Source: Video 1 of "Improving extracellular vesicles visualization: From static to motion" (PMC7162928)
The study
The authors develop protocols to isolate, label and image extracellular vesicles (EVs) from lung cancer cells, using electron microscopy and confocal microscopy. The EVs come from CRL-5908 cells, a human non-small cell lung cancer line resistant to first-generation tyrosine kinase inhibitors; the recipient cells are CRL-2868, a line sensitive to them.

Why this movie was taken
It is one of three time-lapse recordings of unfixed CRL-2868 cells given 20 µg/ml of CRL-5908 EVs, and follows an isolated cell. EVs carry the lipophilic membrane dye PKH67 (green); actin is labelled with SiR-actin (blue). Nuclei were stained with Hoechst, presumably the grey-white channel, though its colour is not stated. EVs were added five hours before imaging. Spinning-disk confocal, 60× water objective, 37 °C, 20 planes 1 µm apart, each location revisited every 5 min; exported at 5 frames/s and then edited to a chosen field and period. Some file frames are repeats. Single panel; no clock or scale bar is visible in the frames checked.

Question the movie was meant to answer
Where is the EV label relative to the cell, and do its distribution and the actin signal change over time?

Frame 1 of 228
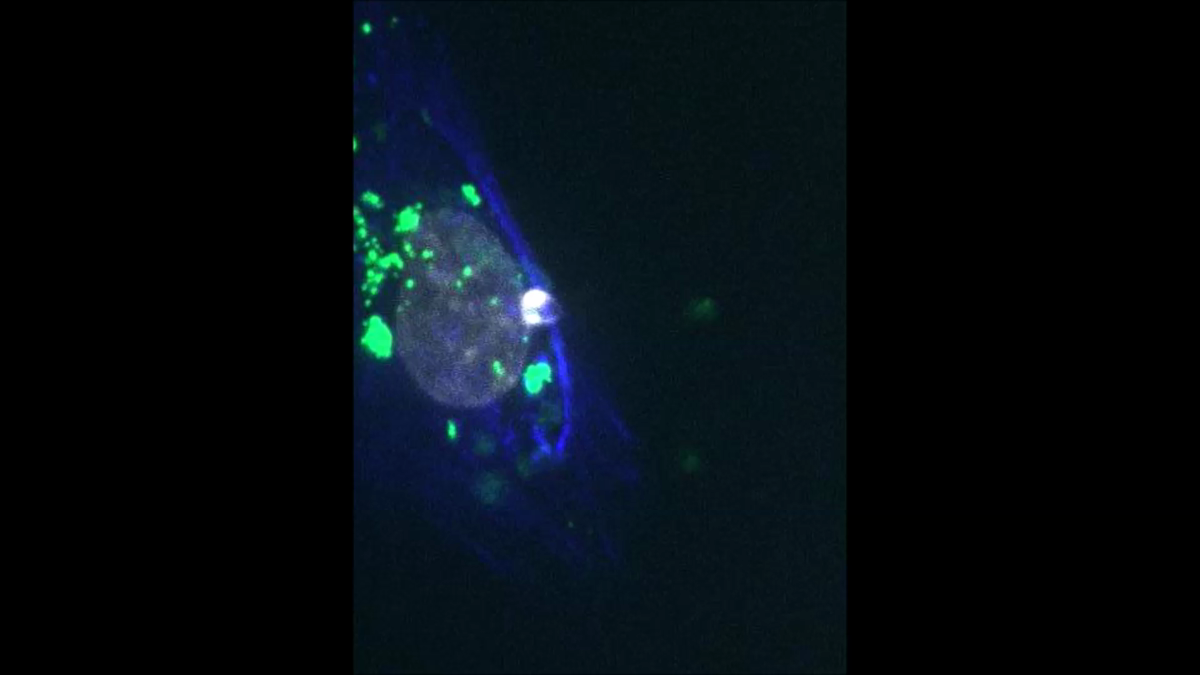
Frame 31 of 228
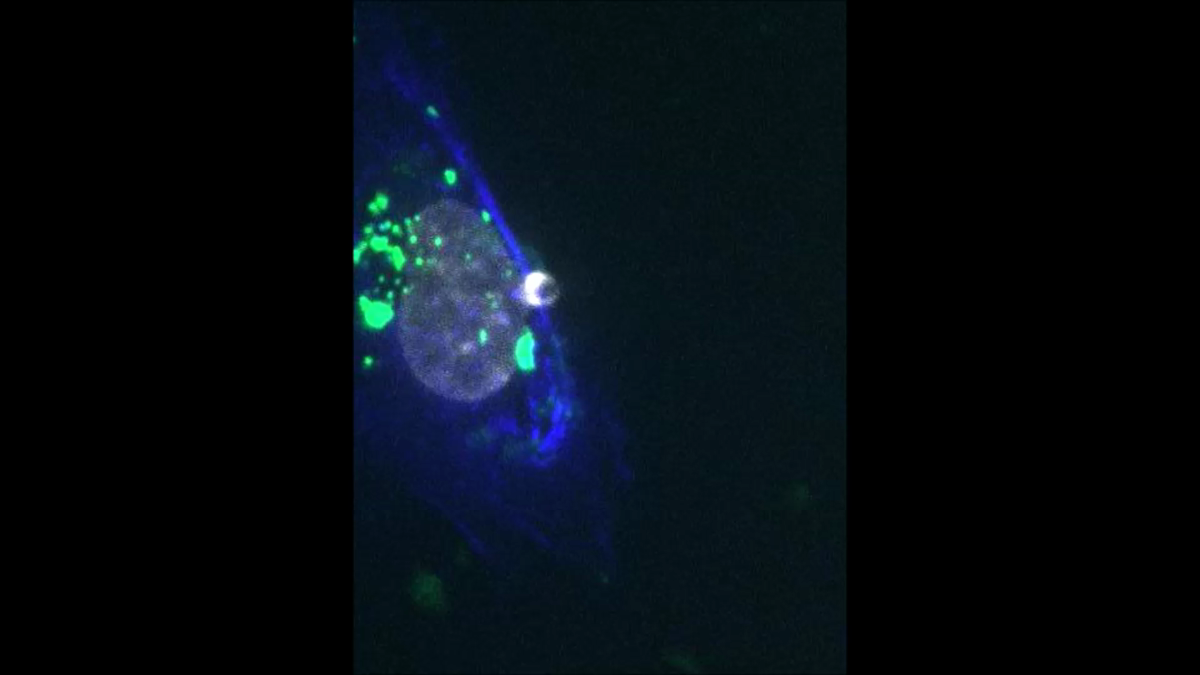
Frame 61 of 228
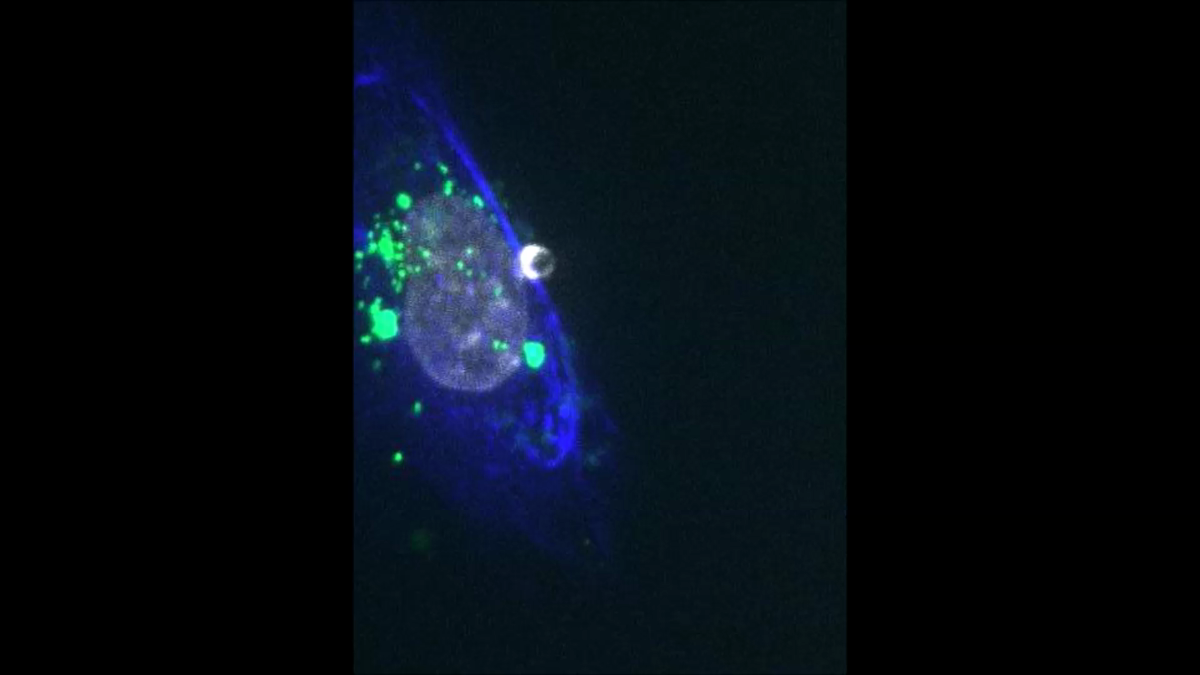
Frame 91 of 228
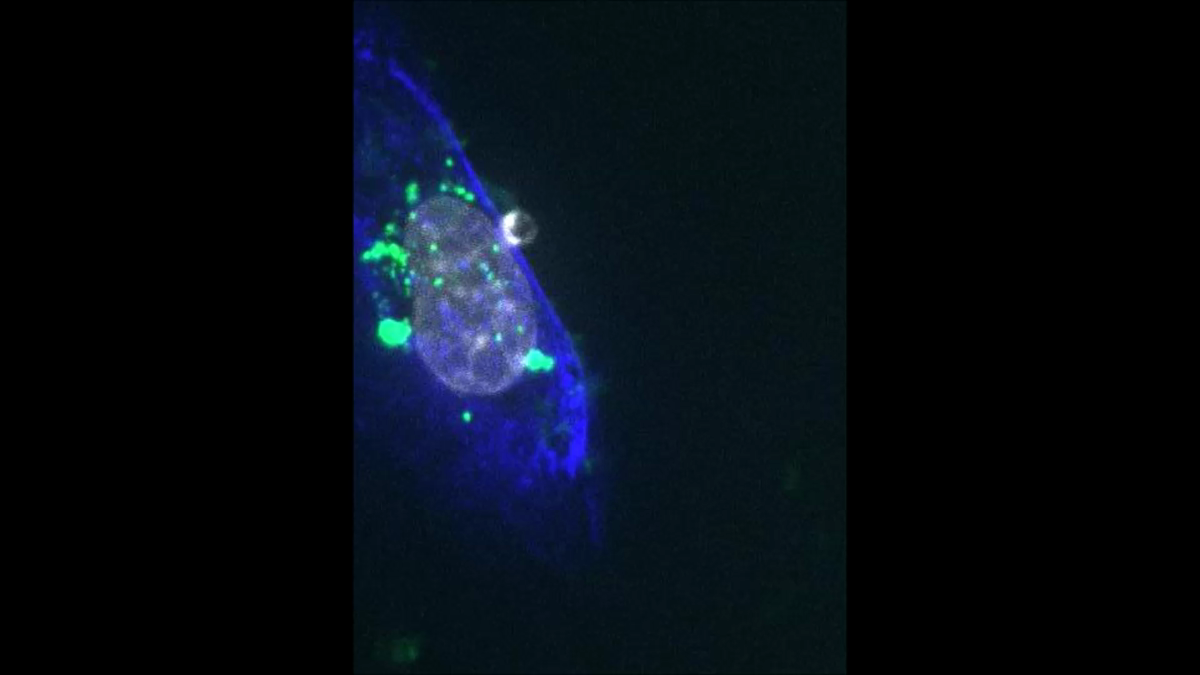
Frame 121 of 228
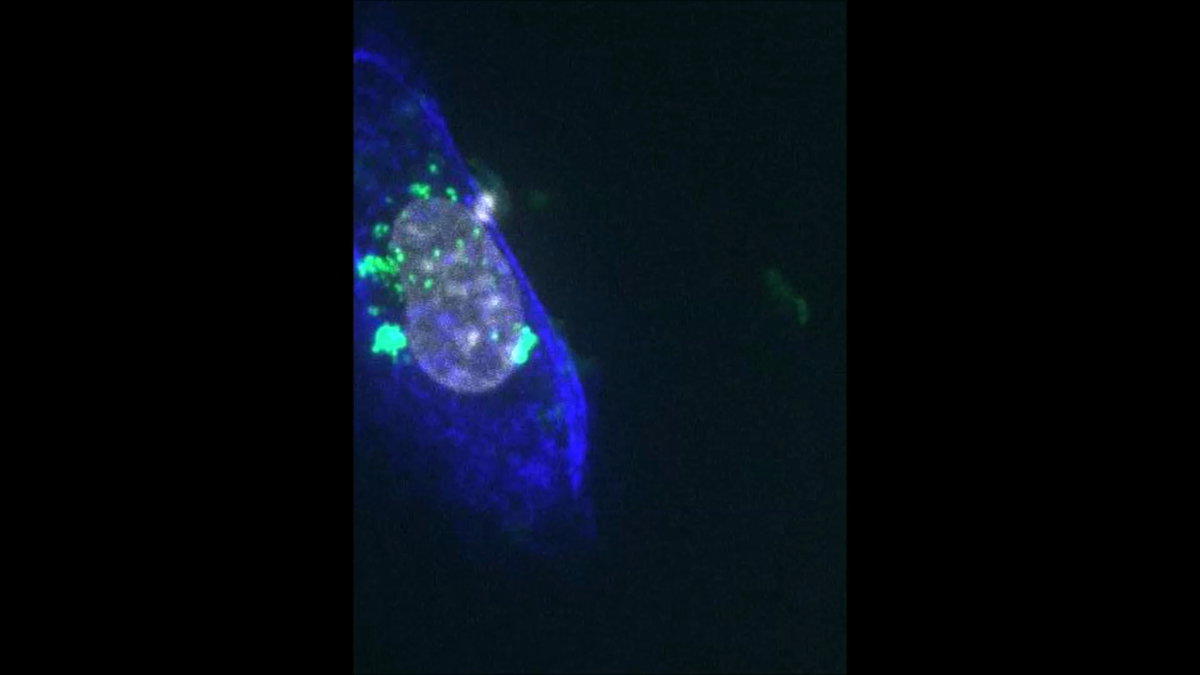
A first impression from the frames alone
The sliding of the DNA-bright body ends around the time its shell collapses to a compact mass. Seen: the body starts as a shell with a dark centre and a brighter side mostly facing the cell, and moves steadily along the cable relative to the nucleus. By frames 109-121 the shell is lost and a lobed, compact mass remains; it then stays near the upper nuclear pole while the whole cell image shifts. Established: crescent-like chromatin is typical of apoptotic material, and surface-bound objects can be carried by cortical flow. Inference: cortical flow may carry a bound apoptotic fragment that becomes trapped, breaks up or is partly processed. The coincidence of collapse and arrest is not explained by passive sticking alone. Rotation of the shell or a focus change could mimic the collapse.

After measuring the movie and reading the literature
Stuck DNA fragment slides, shrinks, then stops
In one lung cancer cell, a DNA-filled fragment, probably left by a dead cell, slides along the cell edge, gradually loses its hollow shape and stops near the top of the nucleus; actin at the edge moved the same way while it slid and was still later, but when the actin stopped, and why the fragment stopped, cannot be settled.

Two limits come first. This is one body in one cell, with no repeat in 0 of 2 other movies. And the timing test that would explain the stop is inconclusive.

A bright, Hoechst-positive body sits on the free edge of the cell. At first it is a crescent or shell with a dark centre, its bright side toward the cell. It looks like chromatin in an apoptotic fragment, but no death marker was used.

The first reader described it correctly. The file holds 37 distinct images, probably with missing time points. Registered on the nucleus, the body travels about 107 px toward the upper nuclear pole and stops at image 20, frame 129. On the way its DNA signal fades and contracts: long axis 41 to 27 px, area 905 to 348 px by image 19. The host nucleus brightens meanwhile, so this is not bleaching. A round shell that only turned should keep its full width in one direction, whereas the end state is about 26 by 22 px, and the outer wall thins first. Projections still allow an elongated body seen end-on.

The interpretation is partly supported. Actin texture ahead of the body moved the same way at images 6-13, above a shuffled null at two lags, and one green speck beyond the body moved at a similar rate. So carriage by the cortex is likely early on, though co-movement does not prove cause. By images 26-36 the actin is static. Between these the measurement is weak: at chance or at its limit for images 12-23. At images 20-27 the actin may still have moved 2-4 px per image after the body had stopped. That goes against a simple stop of the edge, and I have withdrawn that claim. A fading flow remains the simplest reading, at about 45%.

The link between collapse and arrest is also loose. Compaction ends one image before arrest, but the fading starts many images earlier. There are hints of closer contact: an inward shift of about 10 px relative to the fitted edge and a small actin-bright spot. Later the body lies slightly outside again, its faint green cap stays outside, and no actin ring is seen. Engulfment is not shown.

The source passages and Figures 3-5 do not mention this body. Surface beads moving with actin are known, although not in every cell type. What is left is a single fragment that changes form during such transport. Three-dimensional data with annexin V, a membrane marker and several bodies would be needed to separate the causes.

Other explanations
1. The change in the body causes or accompanies its arrest (loss of coupling to the cortex, trapping, start of engulfment): about 22%. For: compaction ends at k19 and arrest is at k20; actin may have moved on after arrest; body centre goes from about 4 px outside the fitted edge (k11) to about 6 px inside (k19), with a small actin-bright spot beside it at k18-21. Against: the body lies about 3 px outside the edge again at k29-36, its green cap stays outside, no actin ring is seen, and fading starts long before arrest.
2. Engulfed and digested, arrest incidental: about 12%. Signal loss fits; a projection cannot place the body inside, and there is no acid or membrane marker.
3. Rotation or focus change of an unchanged shell: about 10%. Against: a round cap should keep its full width (about 37-41 px) in one direction, but the end state is 26 x 22 px; the outer wall thins and fades first; nuclear texture stays sharp. For: only maximum projections exist, autofocus follows actin, the extent depends on the brightness threshold, and an elongated body seen end-on would fit.
4. Stage, nucleus movement or editing makes the arrest: about 5%. Relative motion is about 107 px and the nuclear registration shift is under 21 px to k18. The cell image shifts left about 90 px around and after arrest, so a change in the state of the whole cell is possible.
Other or unknown: about 6%.

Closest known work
Nearest, PMC5299216 (opened in passages): beads bound to the lamellipodium of 3T3 fibroblasts travel rearward at the speed of actin (46 versus 51 nm/s). Same: surface cargo moves with actin. Differs: engineered bead, lamellipodium, cargo does not change. Left as new: only that the cargo is a DNA-bright body that fades and compacts on the way and then stops.
PMC12849310 (opened in passages): in Dictyostelium, surface beads do not move while actin flows; carriage cannot be assumed.
PMC13522565 (opened in passages): zebrafish embryonic epithelium clears apoptotic cells using actin-generated force through E-cadherin/catenin. Same: dead-cell targets handled by non-professional phagocytes. Differs: embryo, engulfment established.
PMC3485219 (opened in passages): phagosome maturation with aged red cells in smooth muscle cells; no nucleus in the cargo.
PMC2518865 (abstract only): virus particles carried along actin-rich protrusions.
PMC2713420 (abstract only): caspase-3-dependent nuclear events in apoptosis.

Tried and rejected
My earlier statement that the actin stops at about the same time as the body is withdrawn: pooling k1-18 (-9, interval -13 to -6) and k20-35 (-1) hid weak intervals and possible movement at k20-27. First tracker failed on a local threshold; replaced by seeds checked by eye. Single-step actin shifts were too noisy, so correlations were averaged with bootstrap, an injected 5 px shift (recovered) and a shuffled-frame null. First edge-offset measure was unreliable and refitted; it stays noisy at k0-k8. The green speck track is valid only for k6-14. Width at the lowest threshold is contaminated by neighbouring signal, so 120 is quoted. Bleaching and display dimming rejected because the nucleus brightens. The major-axis break fit (k8.5) was not used. Two searches for chromatin-collapse stages found no direct match.

